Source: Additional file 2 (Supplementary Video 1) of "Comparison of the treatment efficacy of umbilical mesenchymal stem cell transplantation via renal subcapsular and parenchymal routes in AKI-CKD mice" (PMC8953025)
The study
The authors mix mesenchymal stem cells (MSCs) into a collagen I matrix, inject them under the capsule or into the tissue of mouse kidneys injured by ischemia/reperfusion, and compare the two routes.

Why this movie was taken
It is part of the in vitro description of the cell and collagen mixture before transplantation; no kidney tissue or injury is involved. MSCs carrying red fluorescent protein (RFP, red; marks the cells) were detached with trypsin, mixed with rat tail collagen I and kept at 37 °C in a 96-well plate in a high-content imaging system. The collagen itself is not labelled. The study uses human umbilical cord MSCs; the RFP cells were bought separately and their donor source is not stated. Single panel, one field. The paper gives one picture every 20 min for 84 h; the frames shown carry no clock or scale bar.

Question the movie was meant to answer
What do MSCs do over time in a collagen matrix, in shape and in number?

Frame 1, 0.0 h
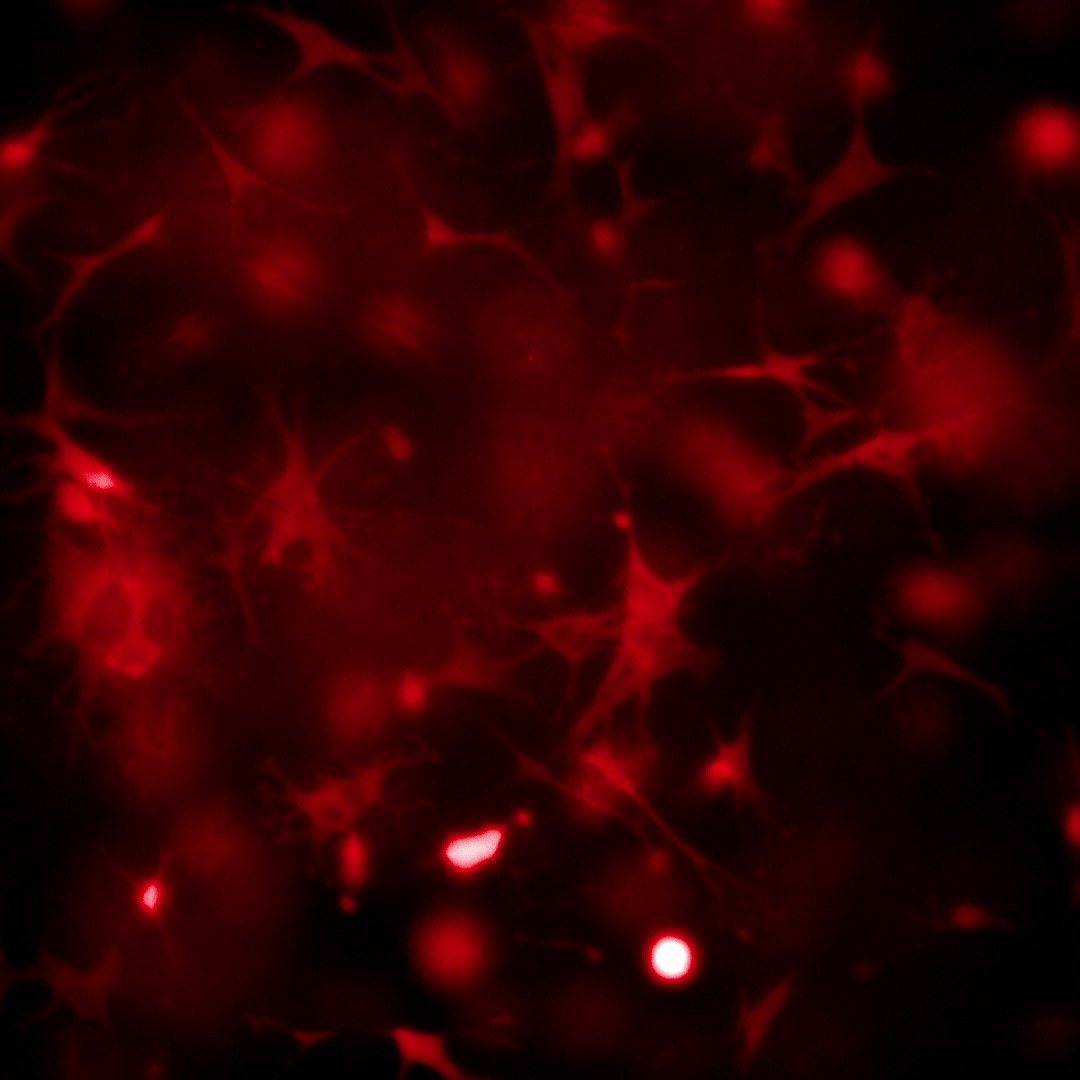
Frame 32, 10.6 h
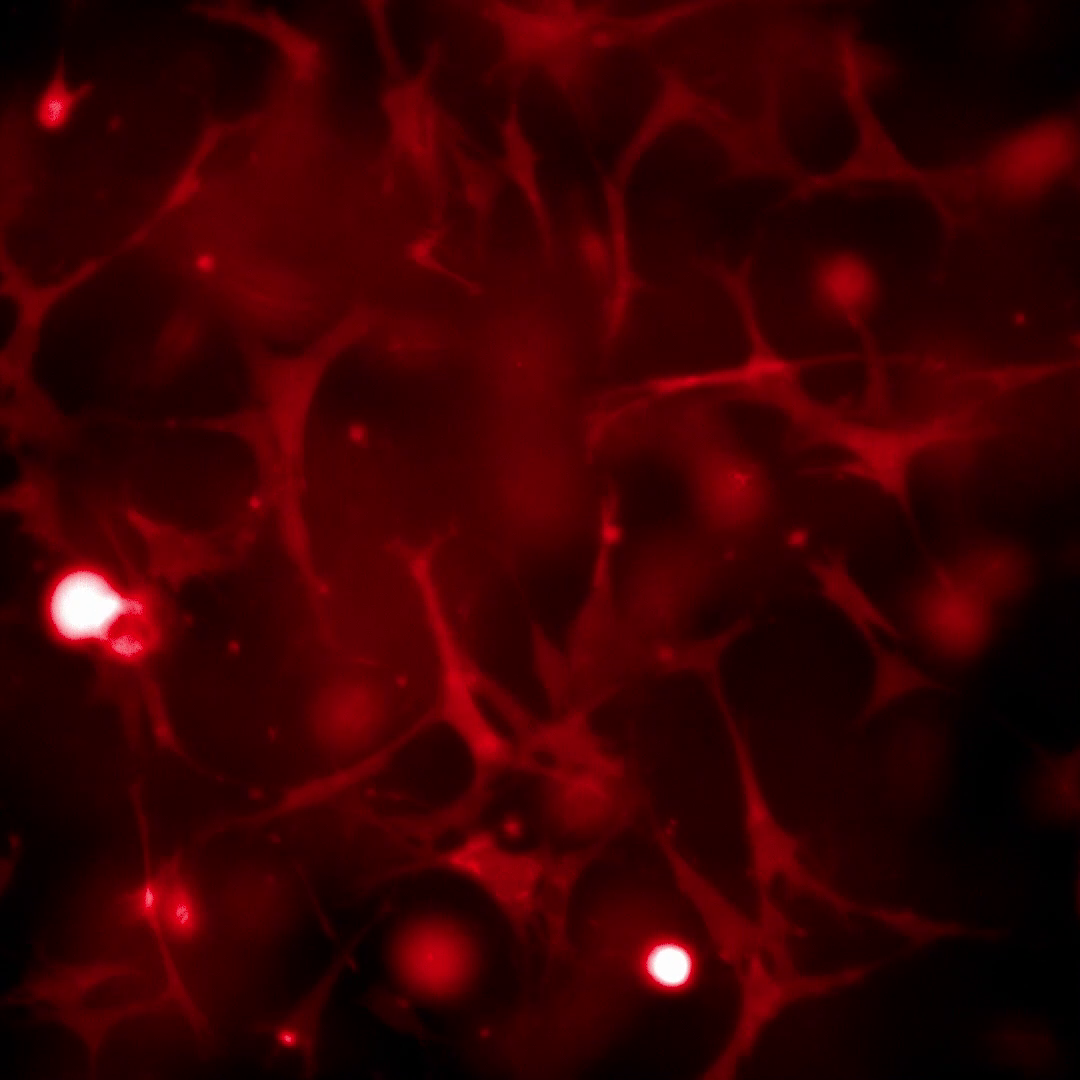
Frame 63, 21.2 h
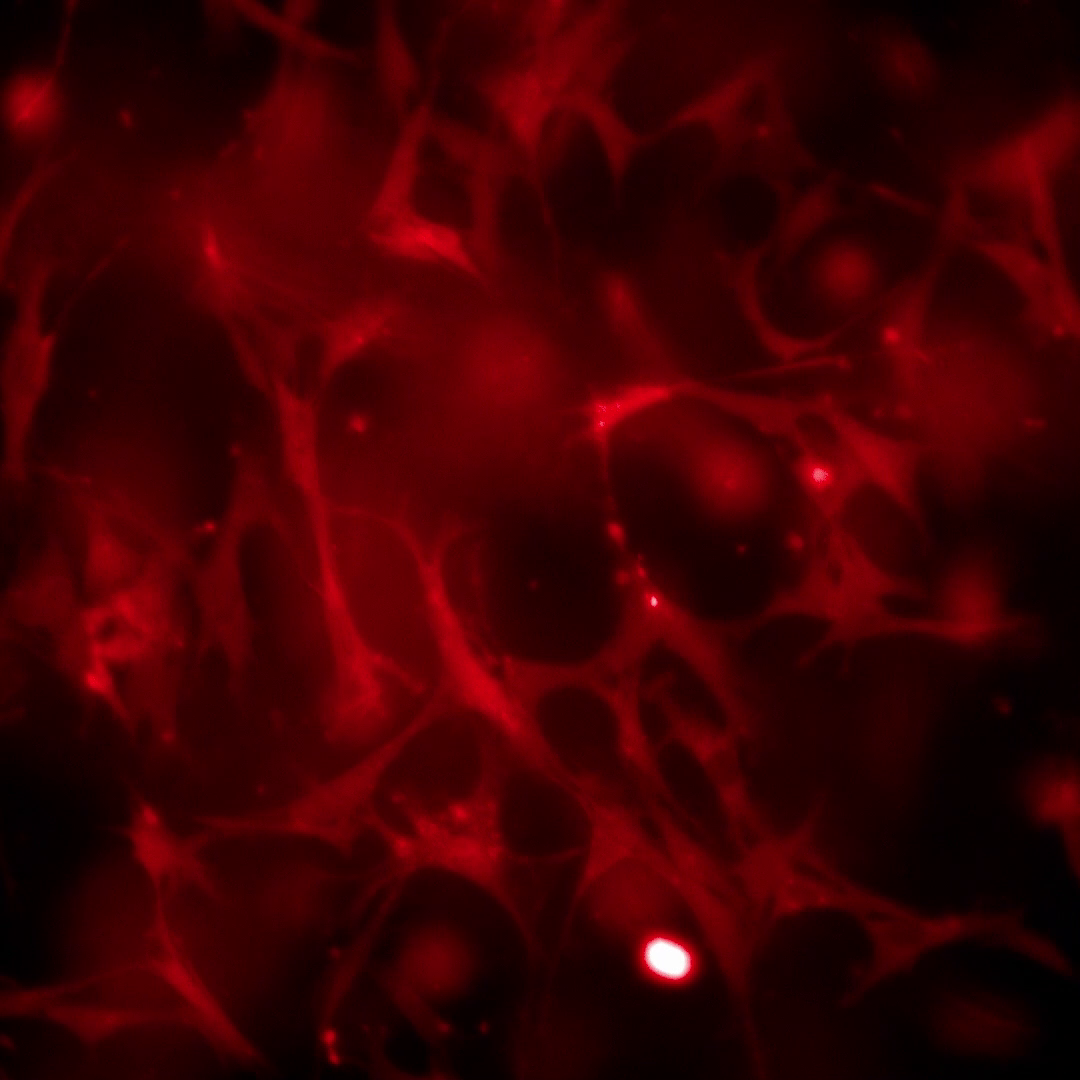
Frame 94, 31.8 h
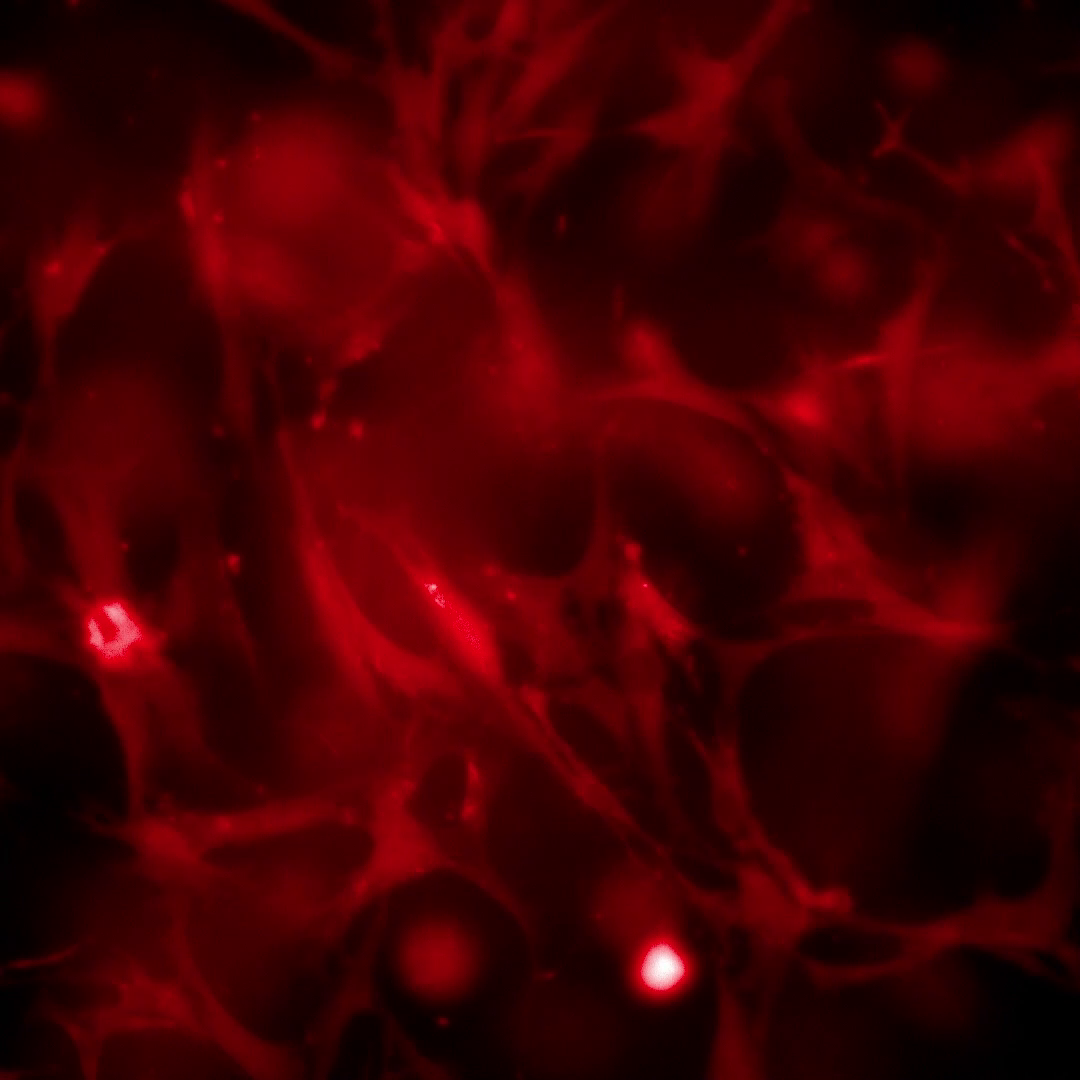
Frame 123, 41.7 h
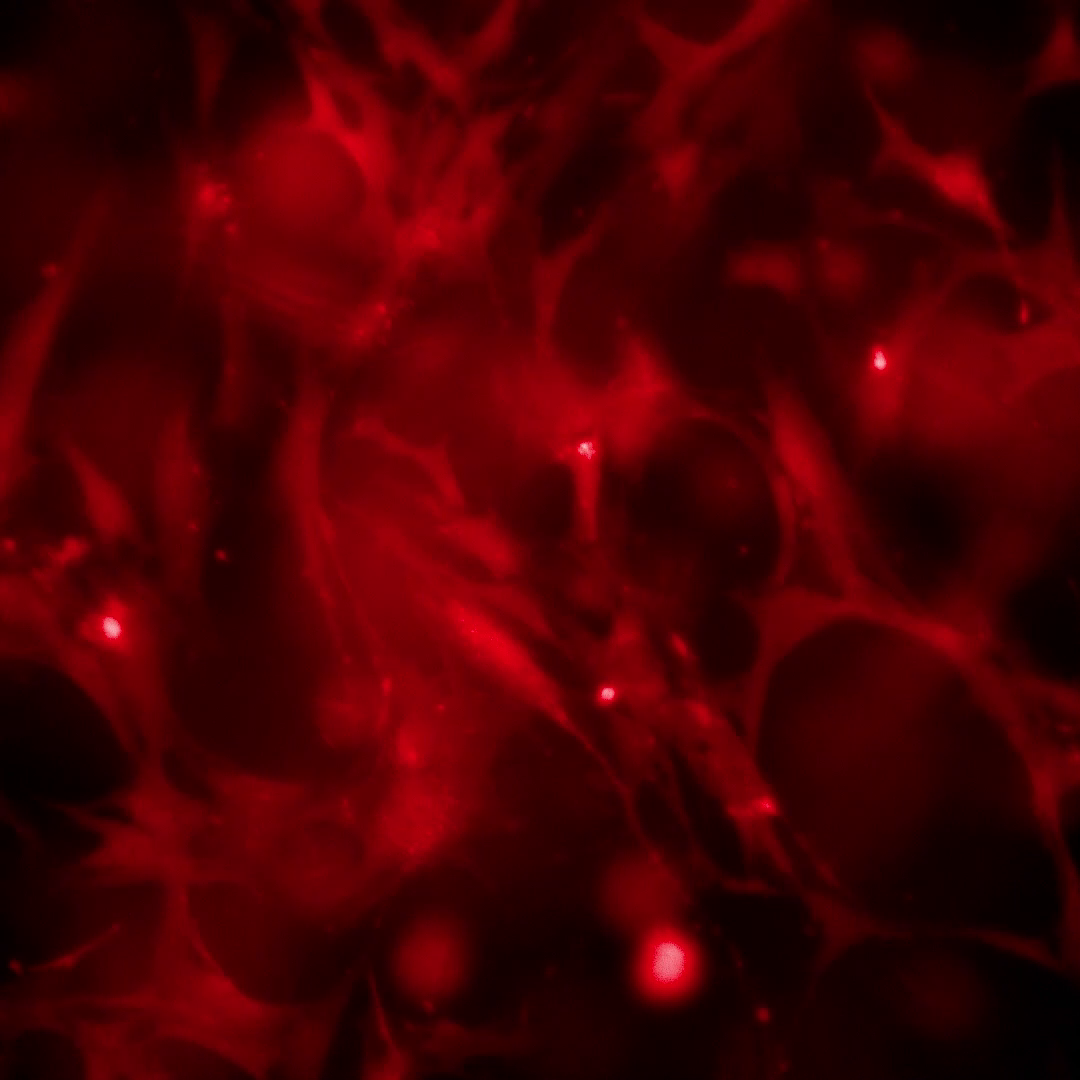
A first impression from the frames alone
Cell-free round haloes centred on immobile round bodies, with MSCs curving around them. The notes treat the RFP-poor spaces as tension arches or obstacles, but several have a small or blurred round body near the middle. The lower-centre blurred ball hardly moves from 0 to about 55 h and sits in a dark disc with a curved cell rim from about 5 h. A dim speck just above it has its own smaller hole at about 5-19 h. The upper-right ball has a dark surround at about 14-38 h, and the central-right space holds a blur early and a speck after 43 h. The inference is that MSCs avoid or cannot enter a zone around unspread cells or debris. Possible causes are a fluid pocket or bubble, collagen cleared or compacted locally, or a repulsive cue. A bubble acting as a lens could also give a dark ring with a bright centre.

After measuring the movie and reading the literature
Stem cells arch around a few round bodies
Two of 11 blurred round bodies, including the one first noticed, sit in unusually clear ring-edged gaps for part of the movie, but round bodies as a group have no more empty space around them than matched empty spots, so ordinary arches over gaps with chance overlap is the more likely, unproven, explanation.

Depth and collagen were not imaged, so what makes any one gap cannot be decided here.

Mesenchymal stem cells were mixed as round cells into collagen. Most spread into a web with dark gaps; the first reader saw round bodies in the middle of several gaps and suspected that spread cells avoid them.

Part of this is real. The lower-centre blurred ball stays put, with a curved rim of cells 83-100 px away and a dark ring between. Ball and ring are concentric to within 15 px until about frame 120; then the hole moves 19-35 px off. In frames 15-47, this ball and the central one, 2 of 11 hand-picked bodies, have clearer gaps than all 137 matched empty points; the upper-right ball comes close, and 8 are ordinary. The comparison was chosen afterwards and the points share one field, so the two outliers are a warning against my reading, not proof. Only the lower-centre ball stays high in all three time windows.

Do round bodies predict gaps? Against plain random points they did (p 0.004 or less). But a blurred body is easier to recognise where no cell crosses it. Against planted balls that the same detector recovers at equally empty centres, the group difference disappeared: p 0.15, 0.44 and 0.38 for 12, 6 and 3 bodies, and again in a repeat. Half-clearing could be missed (power 0.54-0.89). Only 2-4 of 34-40 holes had a near-centred body, though this exceeded chance in one window (p 0.02).

Between frames 47 and 48 the lower-centre ball fell from 169 to 97 while neighbours, sharpness and the hole hardly changed. For this one body that argues against a lens image and suggests its own RFP. From frame 160 cells border it, and by frames 180-202 overlap it in projection. Without depth, this is not proof of contact.

The likeliest account is ordinary: contractile cells held at a few points have inward-curved edges, as reported in collagen gels (PMC8391736), and unspread bodies project into some gaps. Arch tension was not measured. A collagen pocket around one or two bodies remains possible; a repulsive cue is poorly supported.

The paper text read does not mention these spaces; Fig. 1B shows the ball and its dark surround without comment, and its 6H panel matches movie frame 1, so times here are probably about 6 h early. The only other movie is surgery. Z-stacks with collagen reflectance would test the pocket.

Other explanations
(1) Real pocket around one or two bodies (fluid, or collagen pulled away or compacted), about 24%. For: the 2 of 11 outliers and the lasting lower-centre rim. Against: cells later border or overlap that ball in projection, the hole drifts off it, and 8 of 11 bodies are ordinary in frames 15-47. Unlabelled collagen, so not tested.
(2) Repulsive or toxic cue from unspread or dying cells, about 5%. Against: no group depletion, later apparent contact, no visible response of the hole when one body abruptly lost signal. A weak cue (half-clearing or less) is not excluded.
(3) Bubble or lens, about 3%. Against: the lower-centre ball dropped 169 to 97 in one 20-min step with neighbours and image sharpness flat. Tested for this 1 body only; brightfield is absent.
(4) Contrast illusion or glare, about 3%. Planted blurred balls did not lower the line measure; the hole persists after dimming (n=1).

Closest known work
Nearest: PMC8391736 (opened). U2OS cells in collagen gels and on micropatterns have concave, inward-bent actin arcs, near-circular on patterns. Same: curved cell edges in collagen with no central body needed. Differs: tumour cell line, actin label, no round bodies. Left as new: only that 2 of 11 round bodies sit in well-marked gaps.
PMC11244807 (opened in part): model of contracting cells densifying collagen into tethers. Same: uneven collagen is expected. Differs: no halo around an inert body.
PMC7511357 (abstract only): cells bridging matrix gaps by protrusion on micropatterns.
PMC8953025 (source): same field, halos not described.
Searches on repulsion, bubbles and self-made holes gave no direct match; a last search was refused because the allowance was used.

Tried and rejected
Local-contrast cell mask: dropped, because subtracting a broad blur makes a false dark ring around bright balls; replaced by a fine curvature mask checked with planted balls.
Hand-picked bodies against random plants: inner density p 0.000, 0.004, 0.002. Not accepted, since bodies over cells are harder to recognise and random points may fall on cells. The matched null removes it.
Distance-to-cell in a check is biased upward because a 32 px disc was erased around each body; with the same mask on null points p is 0.57, 0.65, 1.00 for the hand list.
Centroid tracks in a check leave the lower-centre ball after frame 163 and the speck earlier; later values not used.
A focus jump at frames 47-48 was rejected: sharpness and neighbours stayed flat.

